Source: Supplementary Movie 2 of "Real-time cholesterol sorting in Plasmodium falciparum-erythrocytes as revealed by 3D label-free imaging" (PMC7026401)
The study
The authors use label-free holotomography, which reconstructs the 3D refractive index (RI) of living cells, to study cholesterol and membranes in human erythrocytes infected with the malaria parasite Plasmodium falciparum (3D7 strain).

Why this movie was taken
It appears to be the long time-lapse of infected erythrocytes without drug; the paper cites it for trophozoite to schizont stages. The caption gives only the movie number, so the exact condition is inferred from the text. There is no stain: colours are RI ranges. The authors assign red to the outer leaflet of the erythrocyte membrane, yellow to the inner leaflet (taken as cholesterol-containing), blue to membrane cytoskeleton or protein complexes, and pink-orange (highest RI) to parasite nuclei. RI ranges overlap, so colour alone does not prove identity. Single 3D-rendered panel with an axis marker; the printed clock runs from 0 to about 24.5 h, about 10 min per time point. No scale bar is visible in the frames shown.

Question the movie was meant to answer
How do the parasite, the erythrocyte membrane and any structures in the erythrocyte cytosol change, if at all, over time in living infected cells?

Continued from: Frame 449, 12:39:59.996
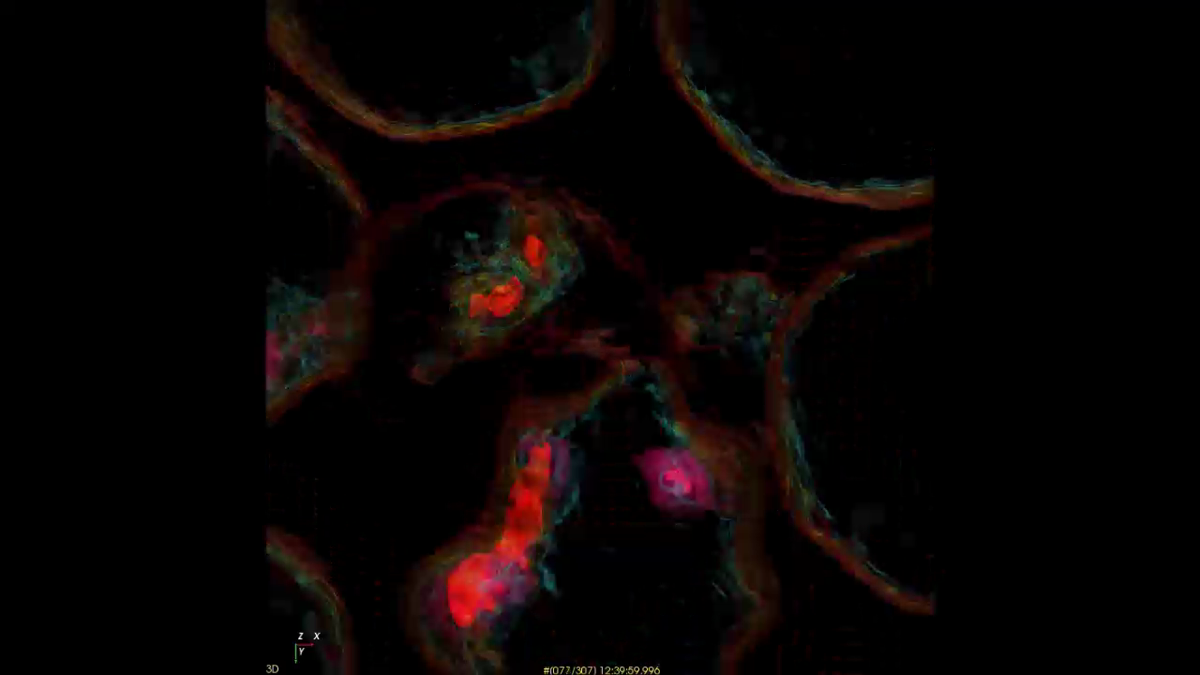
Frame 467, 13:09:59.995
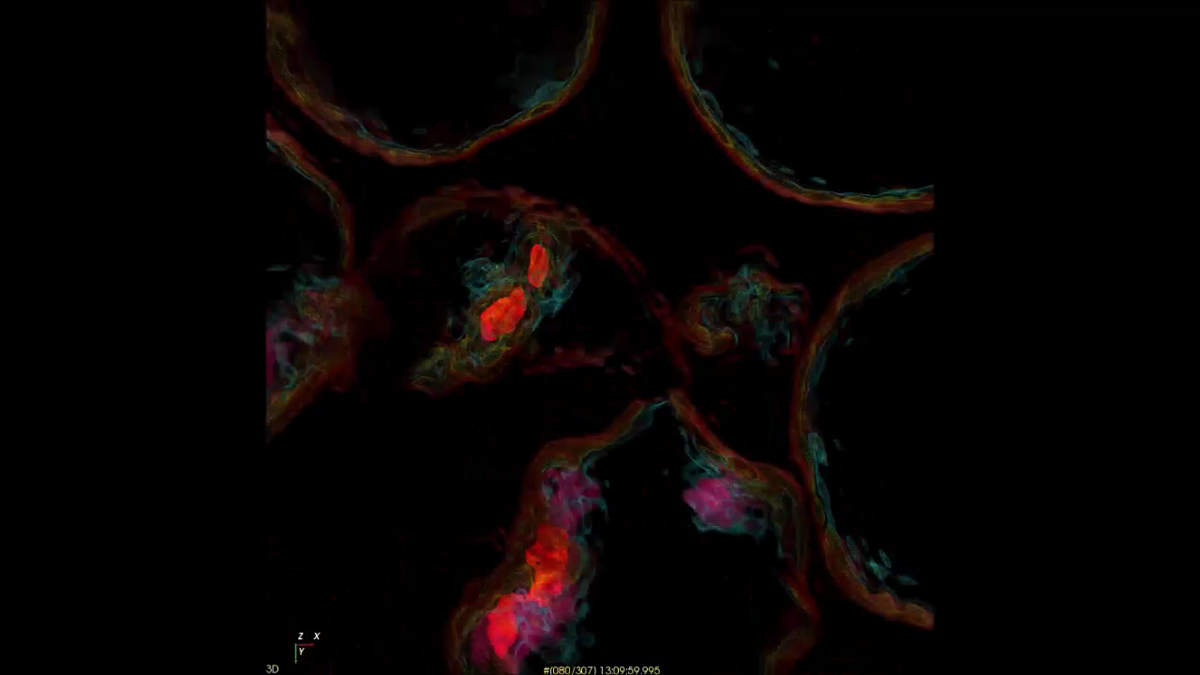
The host's parasite still has a divided dense interior, but the number of bodies is not stable: two at 12:49, three clustered pieces at 12:59, and now a narrow body close to a larger one. Two bodies recurring is compatible with early nuclear division, but orientation and the density threshold could still account for the changes. The envelope's blunt extension now reaches well into the host cytosol as a continuous lobe, probably parasite cytoplasm or vacuole membrane rather than a free vesicle.

In the infected neighbour, less dense fragments briefly bridge the column and the opposite mass at 12:49, so my slight preference for two parasites no longer holds. The opposite mass's dense centre fills, then vanishes by now, and the column loses its dense tip; tilt explains this better than nuclear loss.

The neighbour's peak blunts at 12:49, then sharpens again beside the host and small body even as its shoulder draws away from the host. That favours a weak adhesive tether over crowding alone.

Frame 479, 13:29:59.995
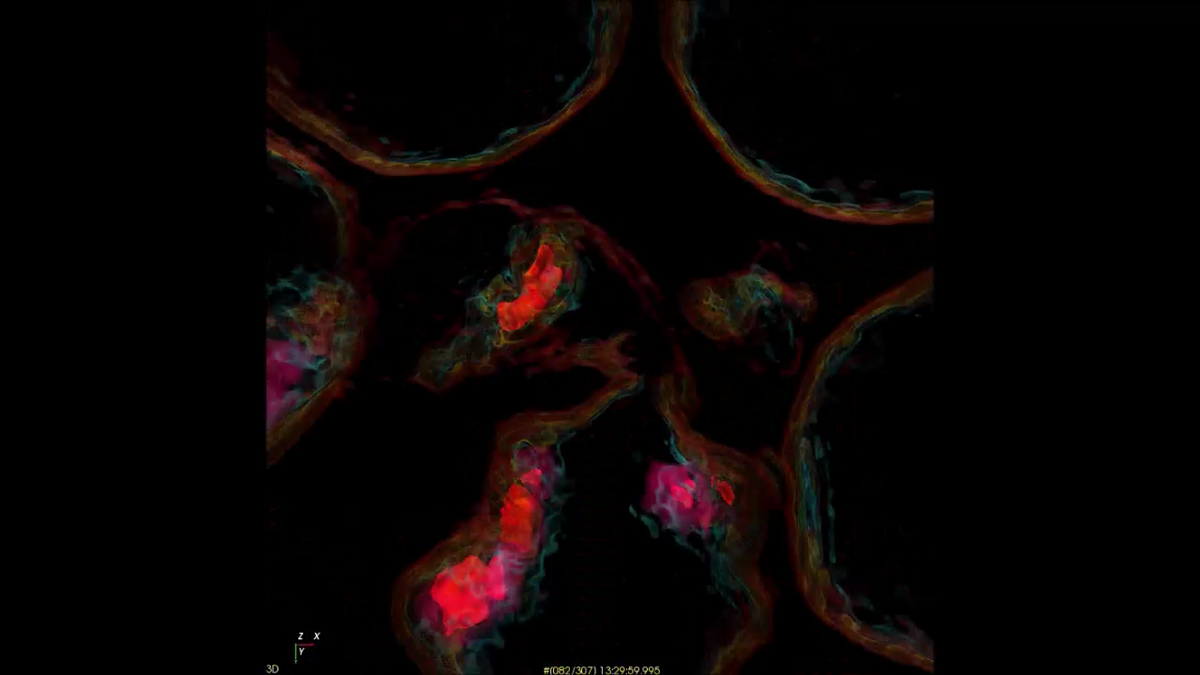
The infected neighbour and the host now appear to be joined at a point. The neighbour's peak, a rounded cap under the host at 13:19, leans as its cell shifts sideways, and the host's lower membrane, now easier to trace, converges on the same tip. Both membranes bending toward one contact suggests adhesion or a tether more than crowding. In other work, exported PfEMP1 makes infected cells sticky, but nothing here identifies the molecule. The gap beside the tip is more likely incomplete rendering than rupture, since the dense contents stay inside.

The neighbour's opposite mass regains its dense centre by 13:19, supporting tilt or threshold rather than nuclear loss. A small separate dense body then appears beside it, and the column's far end stays broad, but neither establishes division or growth.

The host parasite's two bodies join by 13:19 and now form one curved, lobed band, so the recurring pair is not good evidence of separated nuclei. Its blunt cytosolic extension persists, supporting a real parasite or vacuole structure.

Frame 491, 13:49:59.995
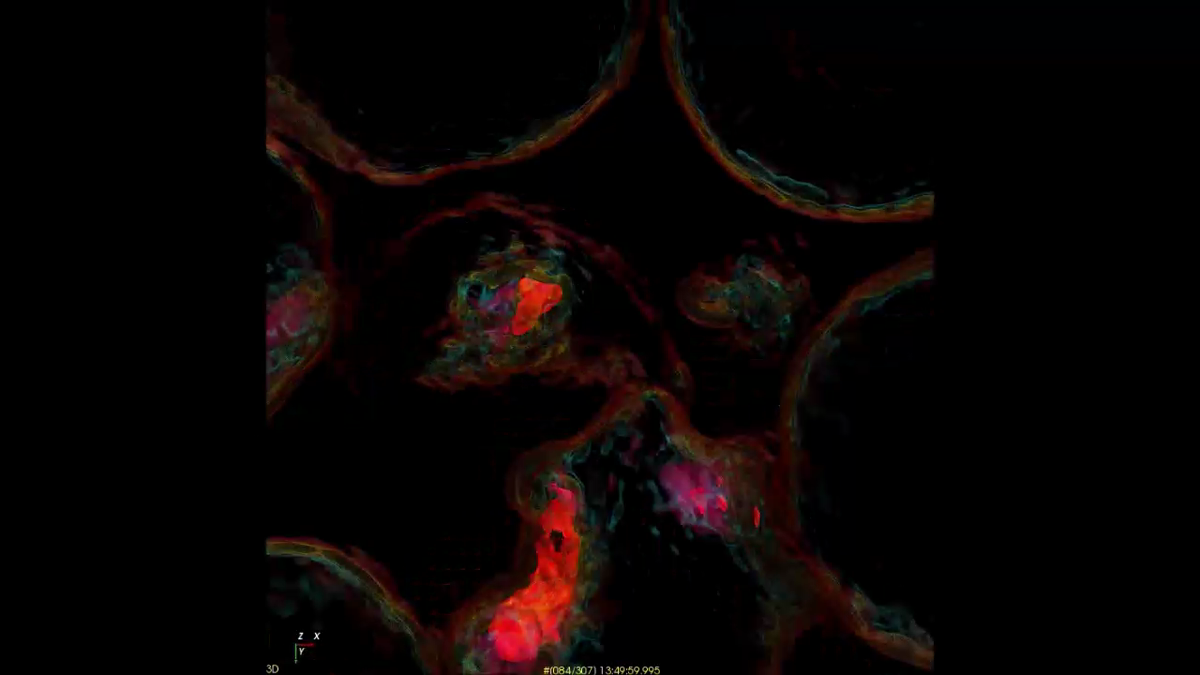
The neighbour and host separate and then touch again, so their contact looks like weak, reversible adhesion or crowding rather than a fixed tether. At 13:39 the neighbour's peak relaxes into a rounded cap clear of the host. Now it is pointed again and meets the host's lower membrane, which tapers toward the same spot. The cap is continuous both times, supporting incomplete rendering over rupture.

Inside the neighbour, the dense column becomes nearly continuous by 13:39, then shows a small hole, perhaps a less dense vacuole or a threshold gap. Scattered protein-range fragments appear between column and opposite mass. They could be exported structures such as Maurer's clefts, but a shift in height or tilt is as likely.

The host parasite's lobed band straightens, then becomes a compact wedge beside less dense material and a small ringed cavity, possibly a vacuole. Its fuller, rounder envelope suggests a turned trophozoite; nuclear division remains unproven. The cytosolic extension persists along the lower side.

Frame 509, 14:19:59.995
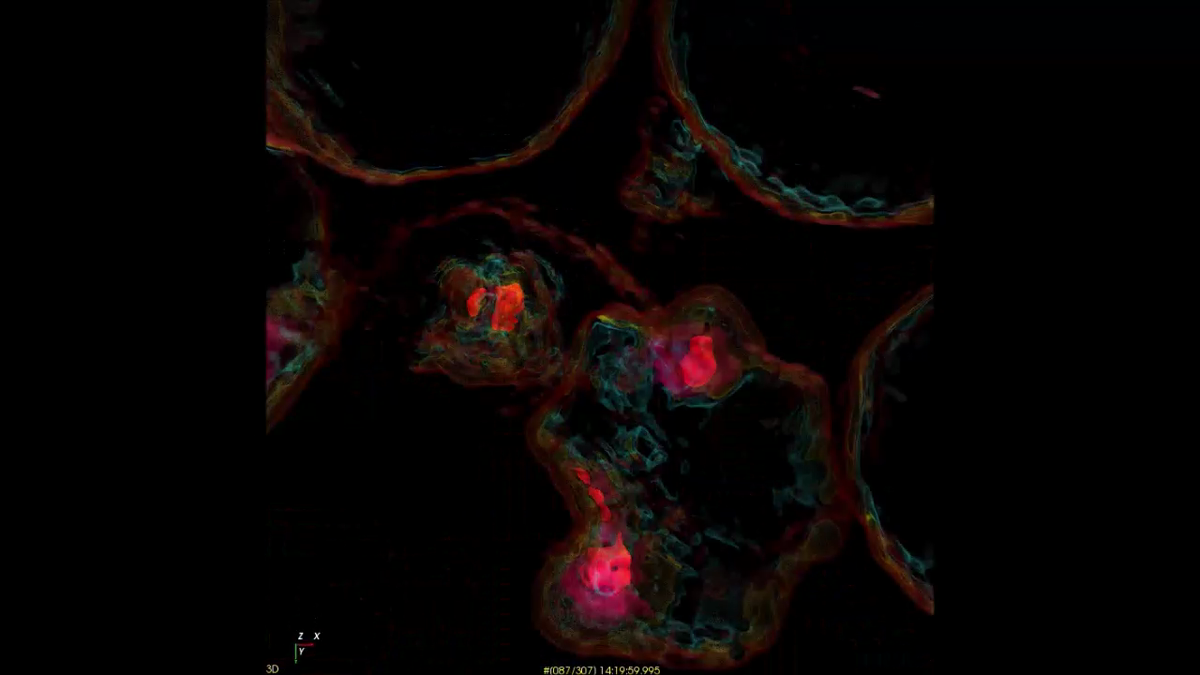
The infected neighbour swings upward and probably rolls, so most of this remodelling is a new view of one cell rather than parasite growth. Its peaked cap persists to 14:09, then gives way within ten minutes to blunt bulges pressed against the host, as its lower outline comes into view. The knobbly membrane bulges around each dense mass, which suggests that the parasites' bulk deforms a still flexible erythrocyte, although lost cell volume could add to it.

The column becomes a compact body with a few trailing fragments, while the opposite mass gains a dense core by 14:09 and keeps it. Two widely separated masses favour two parasites, without excluding one lobed parasite. A protein-range mesh between them appears too abruptly to be newly built; it could be exported membrane structures or folded membrane and cytoskeleton.

The column's hole closes by 13:59, so my vacuole suggestion weakens. The host parasite's wedge is one body at 13:59 but two from 14:09, a pairing that has reversed before, so nuclear division remains unproven.

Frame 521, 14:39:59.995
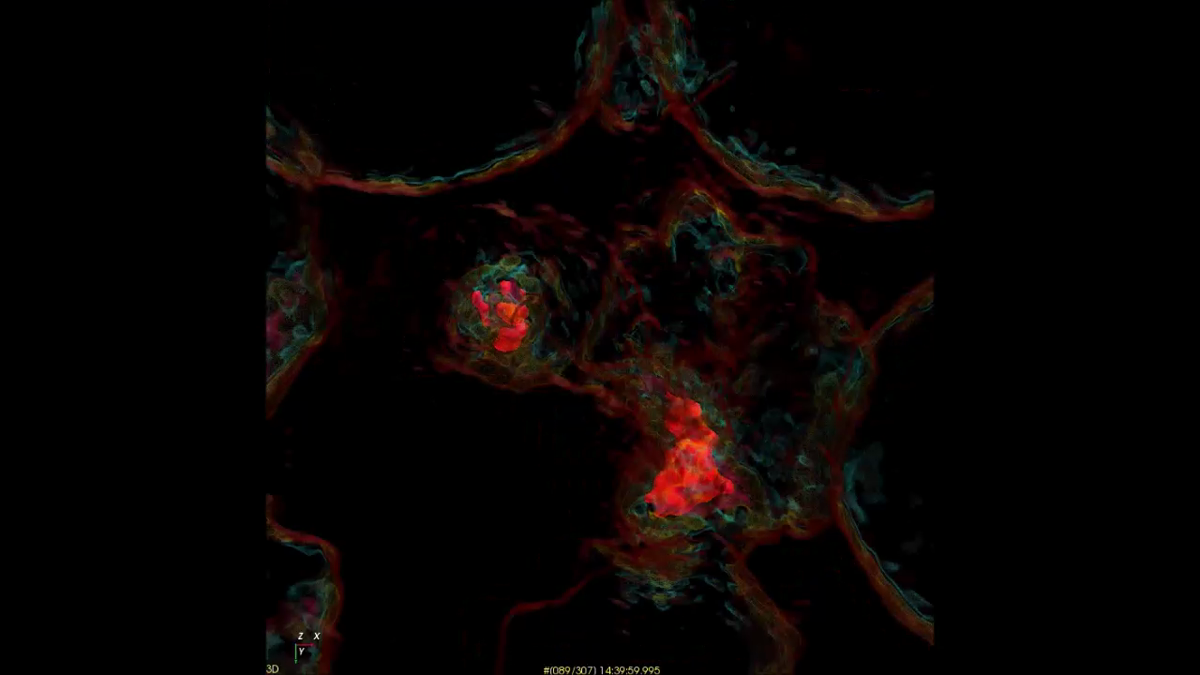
The crowd is still shifting, and the infected neighbour travels farther along the host, mostly in the first ten minutes, before moving slightly away from it. Its lower dense mass fills out by 14:29 into a broad lobed wedge with a tail, and keeps that form. This is too fast for growth: material already just below the density threshold probably crossed it as the cell tilted. The opposite mass loses its dense core as abruptly, leaving protein-range fragments, so two parasites remain unproven.

The host parasite's two bodies shrink to specks at 14:29, then reappear as a cluster of several pieces in a rounder, narrower envelope. Multiple nuclei of early schizogony would look like this, as would clumped haemozoin, but one time point after near-disappearance cannot decide it. The blunt extension is no longer distinct, so it may have been one side of a turned parasite.

A peaked erythrocyte arrives below the neighbour by 14:29 and meets it by now, with folded membrane-range material at the junction, suggesting compression or weak adhesion.

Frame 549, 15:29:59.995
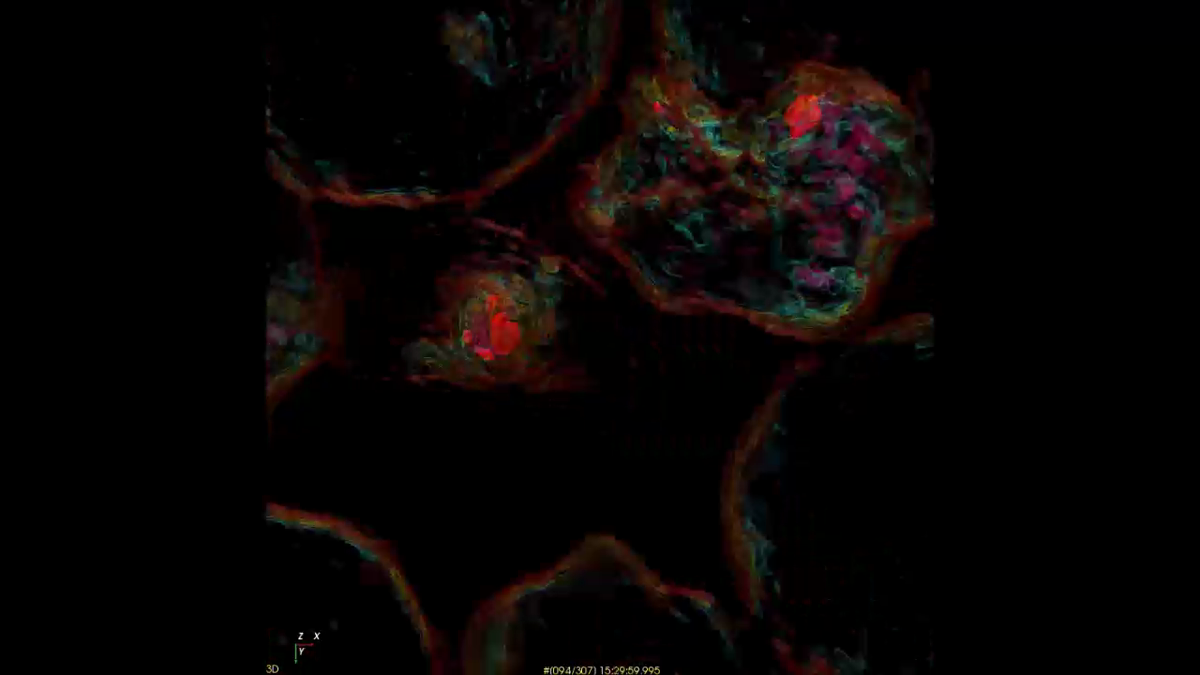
The infected neighbour breaks free of the host and rolls away, which fits weak, reversible adhesion rather than a lasting tether. It first draws in closer, lying against the host parasite's side at 14:59 and 15:09, then leaves within ten minutes and ends up pressed against an erythrocyte beyond, where its margin indents. Its outline is nearly closed now, with contents retained, so it probably has not ruptured.

Inside it, the dense wedge rounds up, then becomes a diagonal band almost reaching the opposite mass at 14:59, and is now two small bodies within widespread protein-range material. Rolling and the density threshold explain this better than growth or nuclear loss. The brief near-continuity keeps a single lobed parasite as plausible as two.

The host parasite's cluster shrinks to one body at 14:59, scatters into fragments, then regroups as a rounded body with narrow pieces. This weakens the early-schizont reading of that cluster. Membrane- and protein-range material projects again from the lower side of its envelope from 14:59, so the lost extension had probably turned out of view. The host's own far boundary is now poorly rendered.

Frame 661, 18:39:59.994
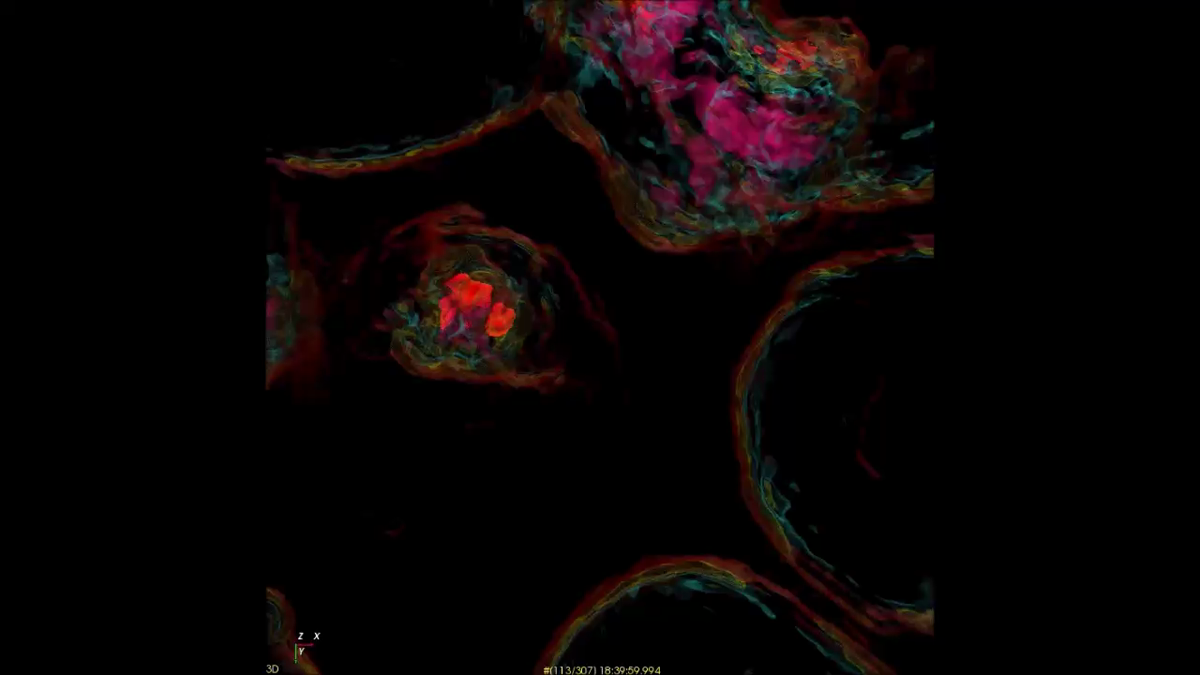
The host's parasite builds up its densest interior so far and then loses half of it. It is one body at 16:30, scattered small pieces at 17:00 and one mass at 17:30, and it fills a broad, holed mass at 18:10 to 18:30, about 1.4 times its largest area before nine hours. Ten minutes later only a large body beside a smaller one remains. Accumulating nuclei, cytoplasm or haemozoin could raise the density, but so fast a fall points to turning or the density threshold, and nuclear division is unproven.

The host membrane arching over the parasite is easier to trace and shows no clear rupture, but the dome has narrowed by about a quarter since 13:40. Loss of haemoglobin contrast or a shrinking host would both do this. Another erythrocyte, with a smaller parasite, drifts past between 16:30 and 17:10, showing that stages are mixed; its outline is as faint and broken as the host's, whereas uninfected cells stay sharply outlined. Infection therefore probably causes the fading.

The infected neighbour probably carries an advanced parasite load, with high-index material filling broad masses by about 16:00 and still much of the cell now, although little is in view at 17:30. A membrane-range band crosses it at several times and a doubled margin appears at 17:30, so two overlapping infected cells, or one folded cell, could explain the separate masses.

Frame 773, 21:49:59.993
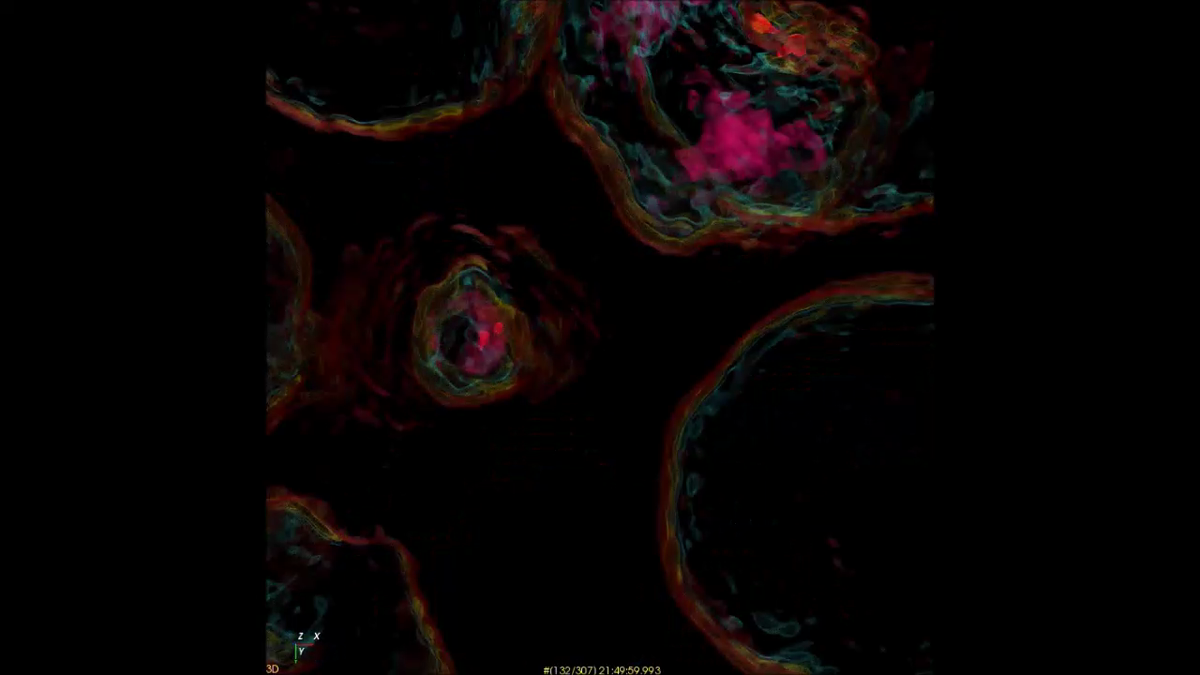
The host's parasite is rounding up inside a smoother, closed envelope while losing its densest material, which suggests a compact late trophozoite or early schizont, or one that is deteriorating. Its dense pieces form a nearly complete ring around a less dense centre by 20:10, shrink to an arc by 20:50, vanish at 21:20, and are two specks beside a cavity now. Nuclei around a central food vacuole could make such a ring, but separate nuclei are not resolved. Moderately dense material remains, so the parasite has not emptied. Earlier dips lasted one or two time points, whereas this one has lasted about forty minutes, so parasite damage is a fair reading beside turning or a height shift.

The host's dome keeps narrowing, its flat lower membrane is lost from view by 20:10, and faint concentric arcs now surround the envelope. The erythrocyte may have collapsed around the parasite or lost its contents, but such ripples can be reconstruction artefacts, so lysis is unproven. Changes of shape just before egress last under ten minutes in other work (PMC3564835), so rounding over hours is not that step.

In the infected neighbour, a curved membrane-range band bounds the lower dense mass from 19:10 and keeps returning, favouring overlapping cells or a deep fold. That mass fragments at 20:50 and regroups by 21:10, so it shows no steady growth.

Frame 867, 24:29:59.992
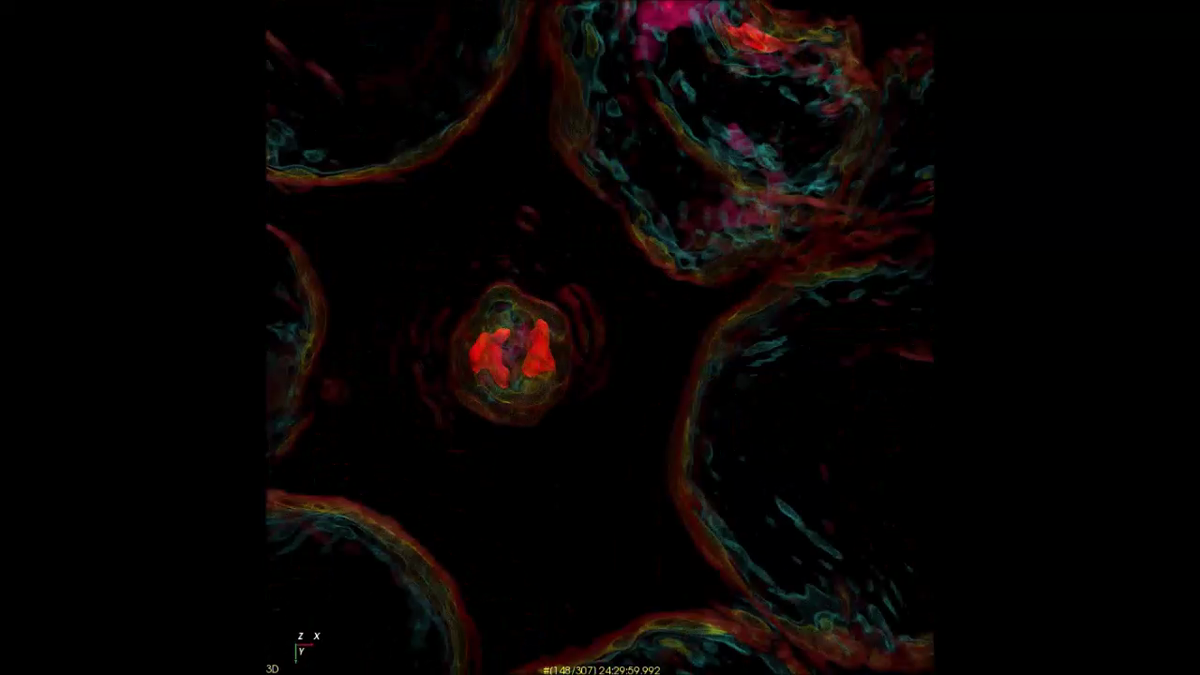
The host's parasite regains dense contents, which weakens my suggestion that it was deteriorating, but it does not grow. One modest dense body at 22:40 enlarges by 23:10, smaller pieces appear opposite it from 23:40, and now two large lobed bodies face each other across a less dense centre. Dense area more than doubles within the last ten minutes, so turning or the density threshold must supply much of that. Nuclei around a food vacuole in an early schizont would fit, but so would dense cytoplasm or haemozoin. The envelope stays the same size throughout, about a third of an uninfected cell's diameter, which is small for a schizont that should be filling its host. A small ringed body sits against one pole of the envelope until about 23:50, perhaps a vesicle or a bleb of the vacuole. The surrounding arcs shrink, and no daughter merozoites or egress are visible, so the host membrane's fate stays unresolved.

In the infected neighbour, the lower dense mass persists to 23:10, then gives way to a protein-range mesh by 23:40. The curved membrane-range band fades meanwhile but is back now, with only faint dense patches around it. Its return suggests a height or tilt change more than parasite breakdown, and supports overlapping cells or a deep fold. The large erythrocyte below, with no clear parasite, has moved into contact, probably by drifting.

